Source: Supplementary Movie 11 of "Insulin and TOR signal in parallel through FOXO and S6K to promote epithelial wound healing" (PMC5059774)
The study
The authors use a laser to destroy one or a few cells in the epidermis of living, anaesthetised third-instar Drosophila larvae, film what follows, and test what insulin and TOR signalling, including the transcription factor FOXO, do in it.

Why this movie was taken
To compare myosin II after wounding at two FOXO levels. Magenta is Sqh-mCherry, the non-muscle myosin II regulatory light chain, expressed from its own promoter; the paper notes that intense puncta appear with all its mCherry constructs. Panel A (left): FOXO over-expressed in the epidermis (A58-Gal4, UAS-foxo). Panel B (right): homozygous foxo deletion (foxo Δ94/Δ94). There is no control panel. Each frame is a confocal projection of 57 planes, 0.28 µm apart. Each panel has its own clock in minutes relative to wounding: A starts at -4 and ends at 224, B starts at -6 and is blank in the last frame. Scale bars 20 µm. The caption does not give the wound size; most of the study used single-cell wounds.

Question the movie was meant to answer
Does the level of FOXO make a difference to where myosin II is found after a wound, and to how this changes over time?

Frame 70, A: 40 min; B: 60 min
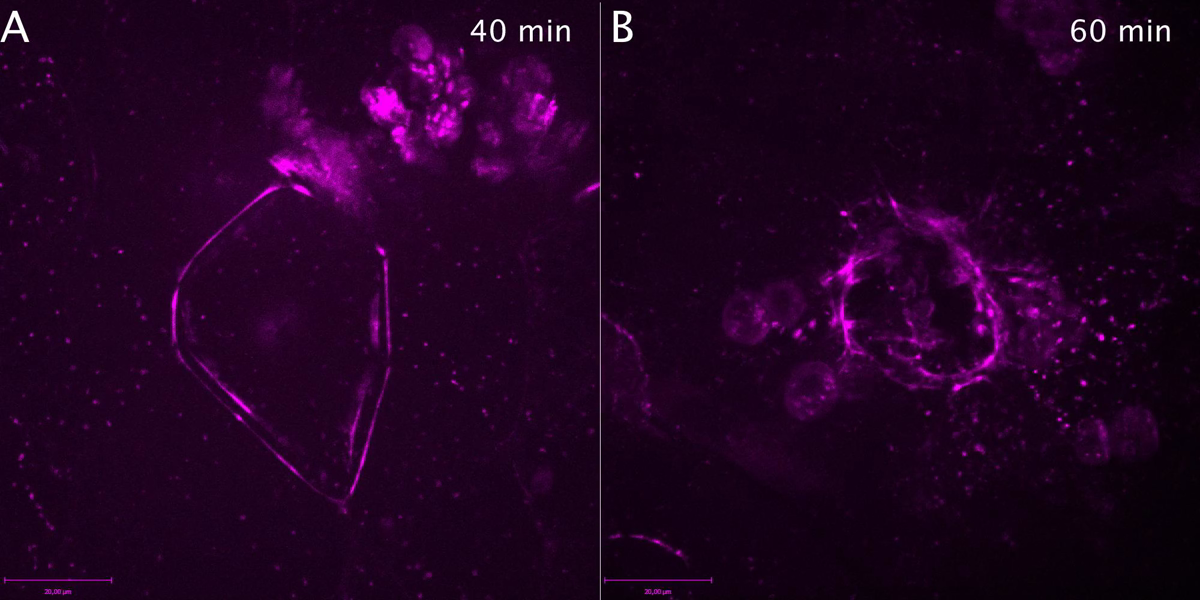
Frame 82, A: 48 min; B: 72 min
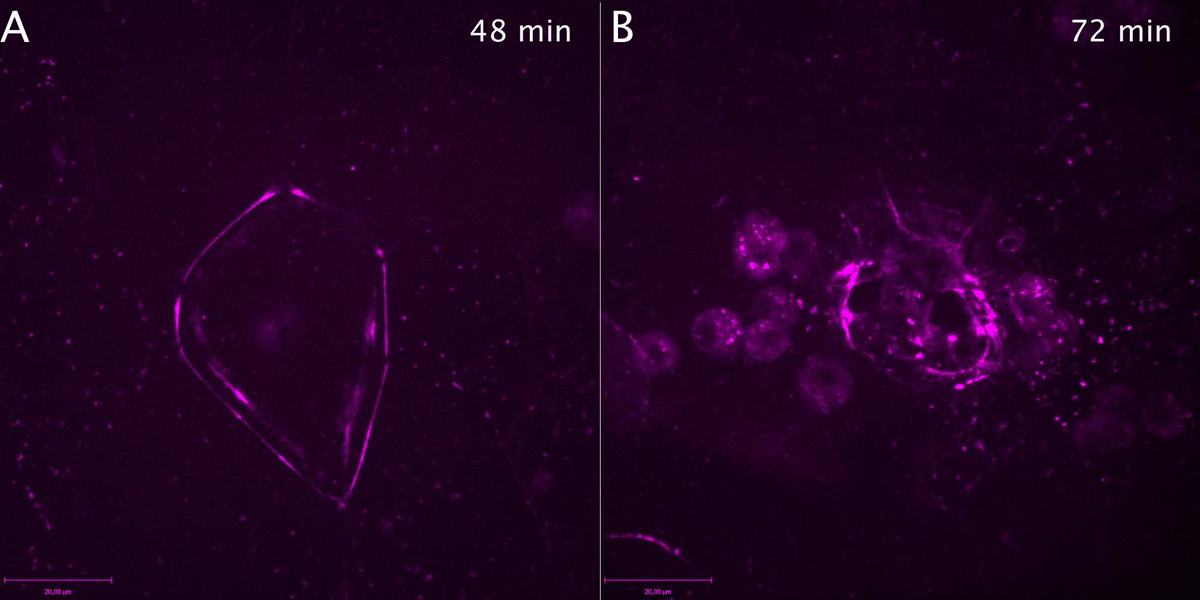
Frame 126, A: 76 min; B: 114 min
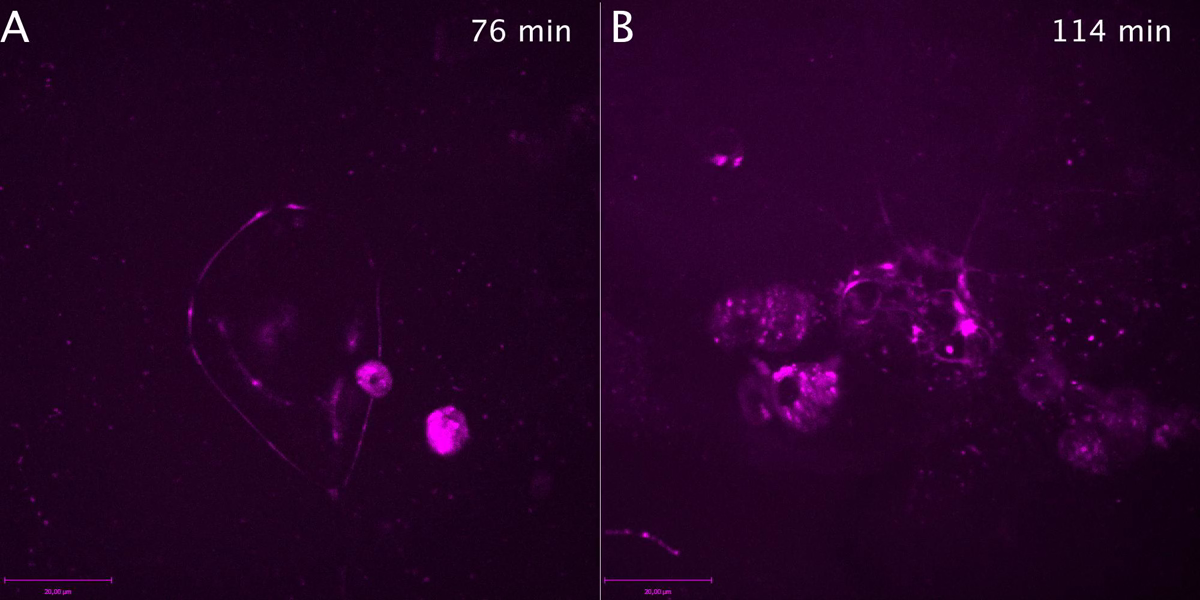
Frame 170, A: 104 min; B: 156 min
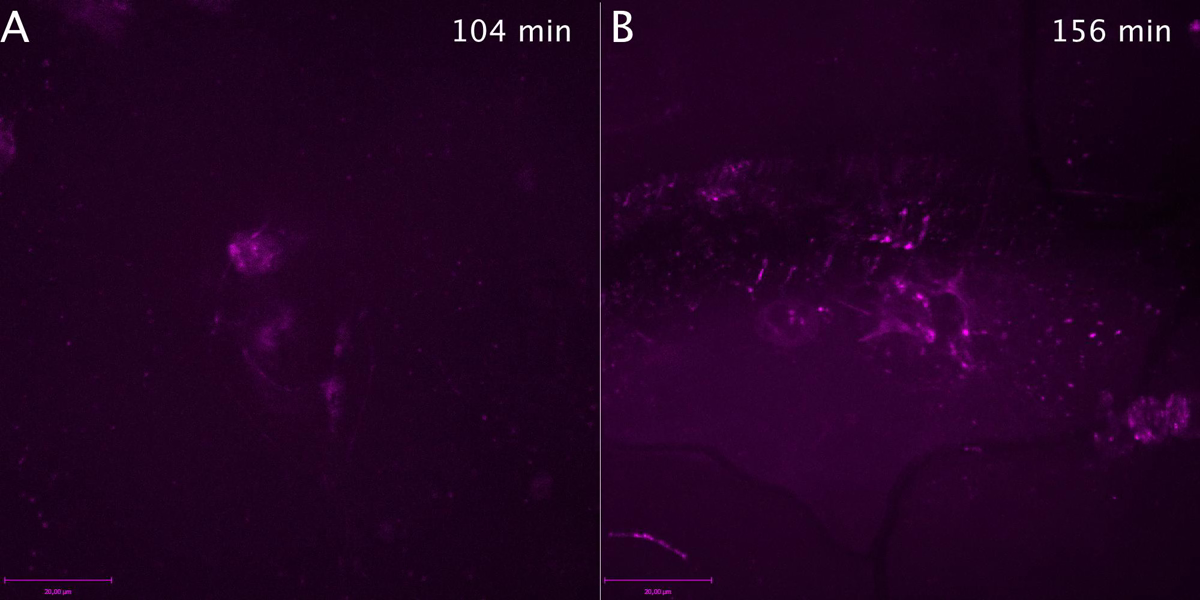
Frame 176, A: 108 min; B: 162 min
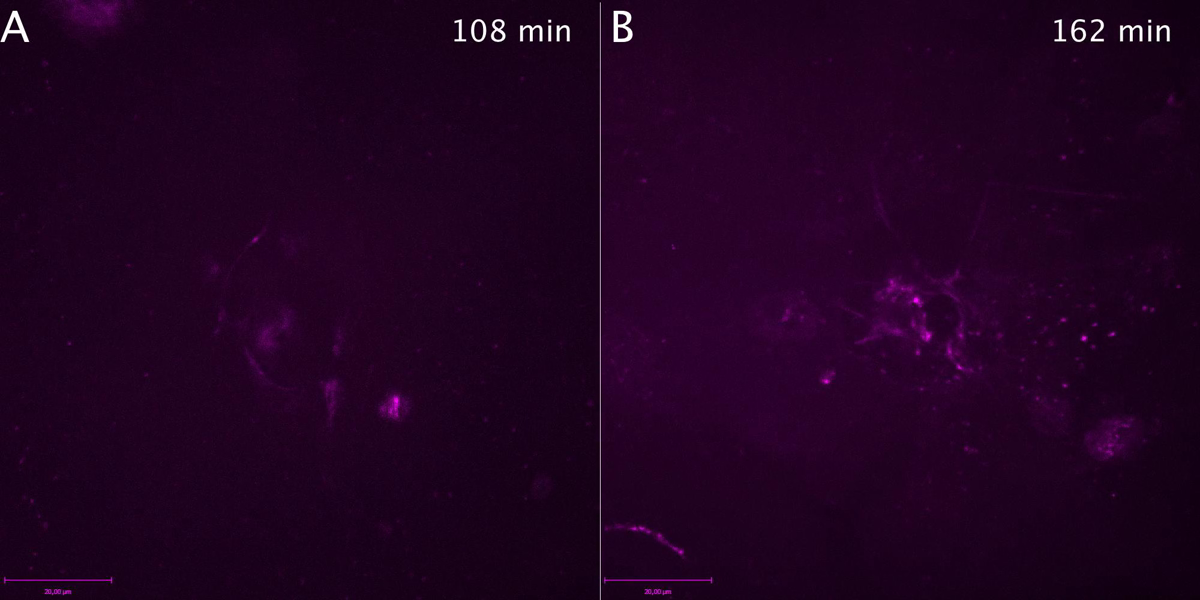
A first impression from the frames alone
Excess-FOXO wound edge speeds up while its visible myosin is disappearing. Seen: the width across the middle goes from about 40 µm at 20 min to 38 at 48, 34 at 76 and 28 at 100 min, while the outline dims and breaks up. Established: wound closure can combine purse-string pulling with protrusion. Inference: edge myosin amount does not set speed here. Protrusion, a medial pool, falling resistance from the dead cell or tissue, or a small cable acting on a shorter perimeter could drive it. Bleaching exaggerates the fading, but it cannot create the acceleration.

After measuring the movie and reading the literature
Wound edge speeds up as myosin label fades
In one fly larva with excess FOXO, most of the myosin-marked wound outline moved in faster after about 75 minutes while its label faded, but much of that fading affected the whole field, a wound with normal FOXO showed the same pairing, and whether myosin drives the movement was not tested.

Three tests this claim needs are missing and cannot be made from these files: a membrane marker in this genotype, an independent bleaching calibration, and cutting the cable. What follows is a description of one wound.

The wound has a thin outer myosin line and patchier inner lines running ahead of it. I followed the outer line to about 100 min. Area falls by 7.8 µm² per min early, 5.6 in the middle and 10.5 late, so there is a late pick-up. It is smaller than first reported: width is 30.9 µm at 100 min, not 28, and circumference only returns to its early rate. Direct fits show speeding-up on 5 of 8 rays, all on the left and upper left; two right-hand rays and one ray disturbed by a blood cell do not. The contour method found it in 24 of 24 arcs, but they are not independent and a widened search favours that result.

Much of the fading is shared. Edge signal falls to 13% of its 36-min value by 100 min and 151 distant puncta to 20%. Against this reading, the edge-to-puncta ratio first rises to 1.34 [1.06-1.69] at 56 min and then falls to 0.63 [0.38-1.02] at 100 min. So some extra late loss at the edge is likely, although a poorly followed faint line would exaggerate it. The early rise, and a brightening central blob, show that no single bleaching reference is clean. Puncta stay compact, which argues against focus loss.

The pairing also occurs in the 1 normal-FOXO single-cell wound measured: its cable fades more than tenfold while radial speed rises from 0.160 to 0.256 px per min. There, however, area loss is no faster than at first. One insulin-receptor-DN wound also speeds up, partly because its membrane band thickens. In contrast, the paper's averaged control circumference flattens late while the A58>foxo curve steepens (Fig. 9e), and many control area curves decelerate. A FOXO-related delay therefore stays open.

Edge intensity and local speed show no positive relation across arcs, which fits the reader's inference but has little power. Constant tension on a shorter edge, falling resistance and protrusion are untested. Leading inner lines fit the authors' statement that the cable forms behind lamellipodia.

The paper plots the steeper late curve and draws this genotype without a late myosin ring (Fig. 10d); its introduction already says larval closure is driven primarily by protrusion, as does a review I opened. Only the coincidence in one wound is left, so I score it low.

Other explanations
A. Real edge-myosin loss beyond bleaching while the edge advances faster (0.4; compatible with the main account, not FOXO-specific). For: ratio 1.34 to 0.63 from 56 to 100 min, intervals not overlapping; no myosin ring at 80-120 min in Fig. 10d. Against: ratio at 100 min against 36 min has interval to 1.02; late contour misses lower it.
B. Protrusion contributes to the late motion (0.5). For: inner lines lead; lamellipodia reported. Against: no membrane marker here; 2 of 3 inner lines slow as the left outer edge accelerates.
C. Shorter perimeter at constant tension, or falling resistance (0.3). For: radial speed also rises late in the control. Against: no force measurement.
D. Tracking bias explains all the speeding-up (0.15; more likely part). For: widened search; 3 of 8 rays do not accelerate. Against: 5 of 8 do, with the line visible in kymographs to about 100 min.
E. Focus drift (0.1). For: more blood cells late, central blob brightens. Against: puncta stay compact and in place.
F. Late speeding-up is specific to, or stronger with, excess FOXO, as a delayed closure programme (0.2). For: Fig. 9e, where A58>foxo steepens and controls flatten. Against: radial speeding-up also in 1 control and 1 InR-DN wound, though InR-DN also raises nuclear FOXO.

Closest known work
PMC5059774 (source; opened): same wound, circumference curve and a cartoon with no late myosin ring; it does not discuss speed against edge intensity.
PMC6352908 (larval wound review; opened, passages; nearest outside the source): larval epidermal cells close wounds with lamellar protrusions and migration, and the cable is discontinuous at pinch wounds; same idea that the cable is not the whole motor, without a speed-versus-fading measurement in the passages read.
PMC9616804 (Piezo, fly embryo; opened, passages): faster closure with no measurable difference in edge myosin enrichment but a more uneven cable; different stage and gene.
PMC4510701, PMC7810754 (search abstracts only): crawling and cable act together; basal lamellipodia with discontinuous cables.
PMC4197445 (title and opening only): myosin II not needed for Dictyostelium membrane repair.
Left as new: only the measured coincidence in 1 excess-FOXO wound and its likeness in 1 control wound.

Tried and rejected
First contour tracker jumped to the inner line at lower left; re-run forward and backward from a 60-min seed. Rays at 125-145 and 0 degrees followed the inner line and were not used for the outer edge. Percentile puncta intensity was contaminated by blood cells at 76-84 min; replaced by tracked puncta. Panel background rejected as bleaching reference because it fluctuates. Defocus not supported as main cause. Movie 2 scale bar not recovered; speeds stay in pixels, and its cable and puncta values are not noise-corrected. My earlier claim that the reader's refuting condition (corrected edge myosin does not fall) was met is withdrawn: within the reader's window the corrected ratio falls from 1.25 to 0.63. Four searches on closure phases and on myosin and speed gave no exact match.

